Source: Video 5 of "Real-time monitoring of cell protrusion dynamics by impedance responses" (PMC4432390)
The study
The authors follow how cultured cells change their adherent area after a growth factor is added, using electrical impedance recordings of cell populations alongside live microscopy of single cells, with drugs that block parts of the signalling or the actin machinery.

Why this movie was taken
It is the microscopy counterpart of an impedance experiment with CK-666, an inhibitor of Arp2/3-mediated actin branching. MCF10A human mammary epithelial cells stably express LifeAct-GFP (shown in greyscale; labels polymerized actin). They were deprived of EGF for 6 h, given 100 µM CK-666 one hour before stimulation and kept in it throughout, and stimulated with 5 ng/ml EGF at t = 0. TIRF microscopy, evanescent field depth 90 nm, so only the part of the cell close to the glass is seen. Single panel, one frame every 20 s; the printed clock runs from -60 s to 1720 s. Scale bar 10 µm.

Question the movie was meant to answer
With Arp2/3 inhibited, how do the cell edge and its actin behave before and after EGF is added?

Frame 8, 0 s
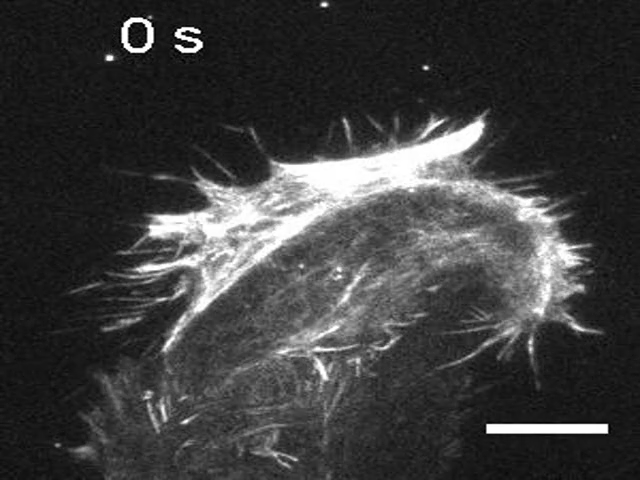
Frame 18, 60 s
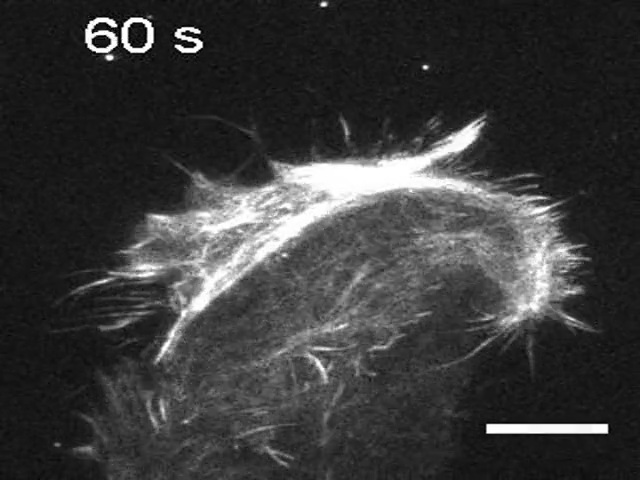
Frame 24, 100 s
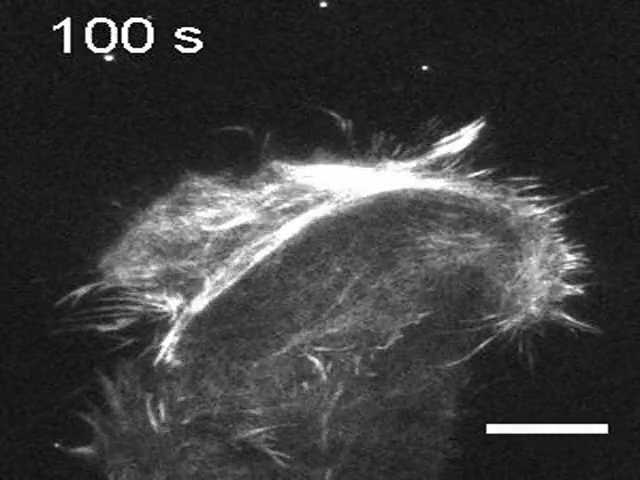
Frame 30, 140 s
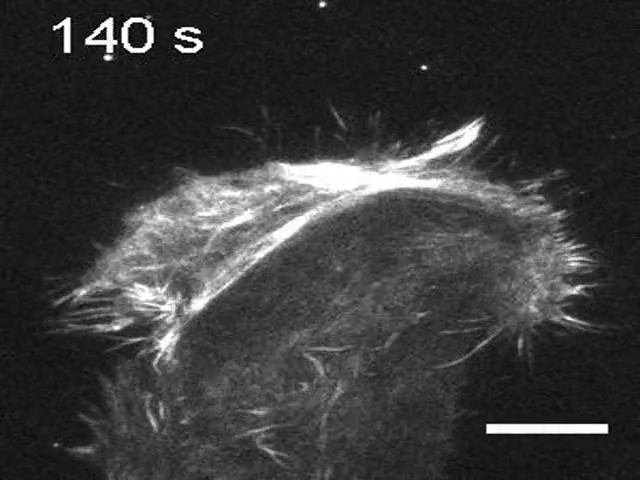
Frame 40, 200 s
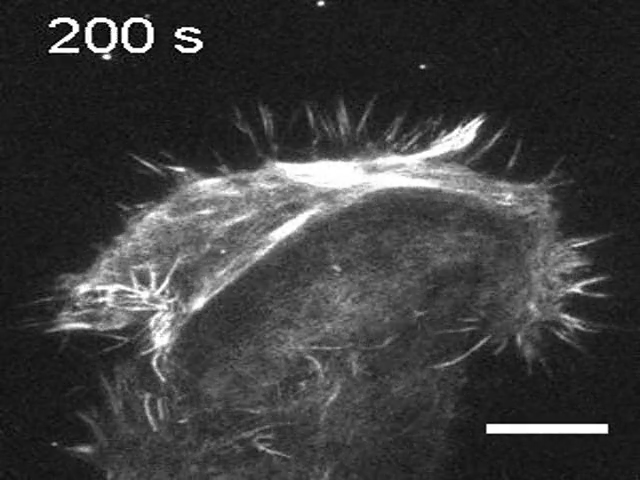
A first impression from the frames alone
A fast, wide sheet forms with Arp2/3 inhibited and then stalls. Seen: membrane with diffuse actin fills the gaps between left spikes between 60 and 100 s, gives a smooth convex front, then almost stops by 140-200 s. Known: broad lamellipodia normally need Arp2/3. Inference: residual or CK-666-resistant Arp2/3, pressure-driven advance after local cortical loosening, or membrane slung between spikes and settling on the glass. The brief burst, beginning as nearby bundles loosen, makes a mechanical origin worth testing, but the cell was already protruding before EGF.

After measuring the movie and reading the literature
One drug-treated cell still spreads a sheet
In the only filmed cell given CK-666, a drug expected to block sheet-like protrusion, a broad actin-containing sheet spread from one end for about two minutes after EGF was added and then mostly stayed, although the paper says such sheets were completely abolished.

The authors present this movie as the case where Arp2/3 inhibition turns EGF-induced lamellipodia into filopodia. In the single cell shown, that change is incomplete. Three tests needed for a mechanism are absent from these files: mock addition in CK-666, a readout of Arp2/3 activity, and a membrane or height signal.

What is seen. Before EGF the left end is a tuft of very bright bundles and spikes. From about 40 s after EGF the bundles loosen, and a broad actin-containing sheet advances past the old edge with a smooth convex front at 100 s. The fan covers 106 um2 at 0 s, 155 at 100 s and 182 at 180 s, then levels off. Its gain over 40-100 s is 34-42 um2 at nine mask settings, against 8-11 for the best minute after 240 s. The front peaks near 4 um/min and drift is sub-pixel. The first reader's observation stands, except that growth ends nearer 180-200 s, and the sheet is mostly kept.

What counts against an EGF response: the fan already gained 13-20 um2 in the minute before EGF, and there is one cell. What favours it: the uninhibited EGF cell takes off at 60-80 s, and the cells with blocked EGFR or latrunculin do not spread. The drug plainly did something, if the cells are comparable: 27% of the free edge advanced more than 1 um, against 73% and 77% in the two cells without inhibitor.

Mechanism is untested. I favour a reduced lamellipodium escaping incomplete inhibition, since CK-666 spares ArpC1B-containing complexes and is weak in this cell line. Yet 100 uM was reported to suppress MCF10A lamellipodia. MCF10A cells with inhibited Arp2/3 also push out blebs and inflating pseudopods; those are slower and unstable, but nothing measured here rules out a pressure-driven advance. Some lower gaps brighten gradually, so membrane settling may contribute there. The rimless front is shared with the uninhibited cell, clipping prevents an actin budget, and my flow measurement failed its control.

The paper says lamellipodia were completely abolished, while its own Fig. 6A panel at 160 s shows the filled sheet under the word 'Protrusion'. It is pictured but neither described nor measured. The nearest known work, PMC4072770, already shows that MCF10A protrude broadly under Arp2/3 inhibitors. What remains is modest and corrective: one example showing that the filopodia-only description of this experiment is not secure.

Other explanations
1. Arp2/3-independent 'inflating' pseudopod or bleb-like advance after weakened membrane-cortex attachment (about 30%). For: described in MCF10A with Arp2/3 inhibited, including high CK-666; bundles loosen as the sheet forms; local; no bright rim; actin builds up after arrival. Against: published pseudopods last about 30 min at up to 1 um/min and retract; here 2-4 um/min for about 2 min, and it stays. The missing rim does not discriminate, because the averaged S1 edge also lacks one.
2. Membrane slung between spikes settling into the 90 nm field (about 15%; likelier for the lower gaps). For: one gap fills in a 2.3 um step, and pixels reached at 140-160 s brighten gradually beforehand (11-12 to 24-26). Against: upper pixels reached at 80 s stay flat at 14-17 and then jump to 54, with an outward-moving front.
3. Formin-driven sheet (about 5%); not separable here.
4. Spontaneous growth not caused by EGF (about 25%; cuts across mechanisms 1-3). For: pre-EGF growth, bundles already remodelling at -40 to 0 s, one cell, no mock. Against: burst 2-3 times the pre-EGF gain and never repeated in the following 25 min.
5. Drift, defocus, display: excluded for the main event.

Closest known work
NEAREST: PMC4072770 (opened). MCF10A with CK-869, Arp3 siRNA or 50-200 uM CK-666 still protrude as blebs, unstable lamellipodia and inflating pseudopods. Same: cell line, inhibitor class, broad protrusion despite inhibition. Differs in the passages read: not timed to acute EGF, up to 1 um/min over 30 min, unstable. Left as new: only one example of a fast, lasting sheet within 3 min of acute EGF in CK-666, and that it contradicts the source paper's wording.
PMC11316031 (opened): CK-666 fails to block branching by ArpC1B complexes; a leak mechanism, not EGF sheets.
PMC9189929 (opened): CK-666 IC50 56 uM, MCF10A EdU assay.
PMC4713067 (opened): growth-cone lamellipodia recover 5-8 min after CK-548.
PMC7882613 (opened): Arp3 deletion abolishes fibroblast lamellipodia, more filopodia.

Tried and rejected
Retrograde flow by patch correlation: zero in the sheet, but also in background and mostly in S1/S2 lamellipodia; failed positive control, not used. LifeAct budget: fan signal 22.8 at 0 s to 28.3 at 120 s (x1e5), but early clipping prevents telling redistribution from new polymer. Absence of a bright rim: shared with S1, not used. Whole-cell area in the CK-666 movie: 700 at 40 s, 822 at 180, 732 at 340; unstable at the dim lower boundary, so the left region is used. HGF S2 whole mask falls 843 to 733 by 120 s before rising, because it includes another cell; its edge fraction is only approximate. S1 pre-EGF edge fraction (47%) is inflated by the defocused 0 s frame. 'New filopodia only after the sheet': dropped, since 19 spikes were already counted at 0 s. Blebbistatin S6 as a clean repeat: dropped, 18-22% of edge and total area nearly flat.

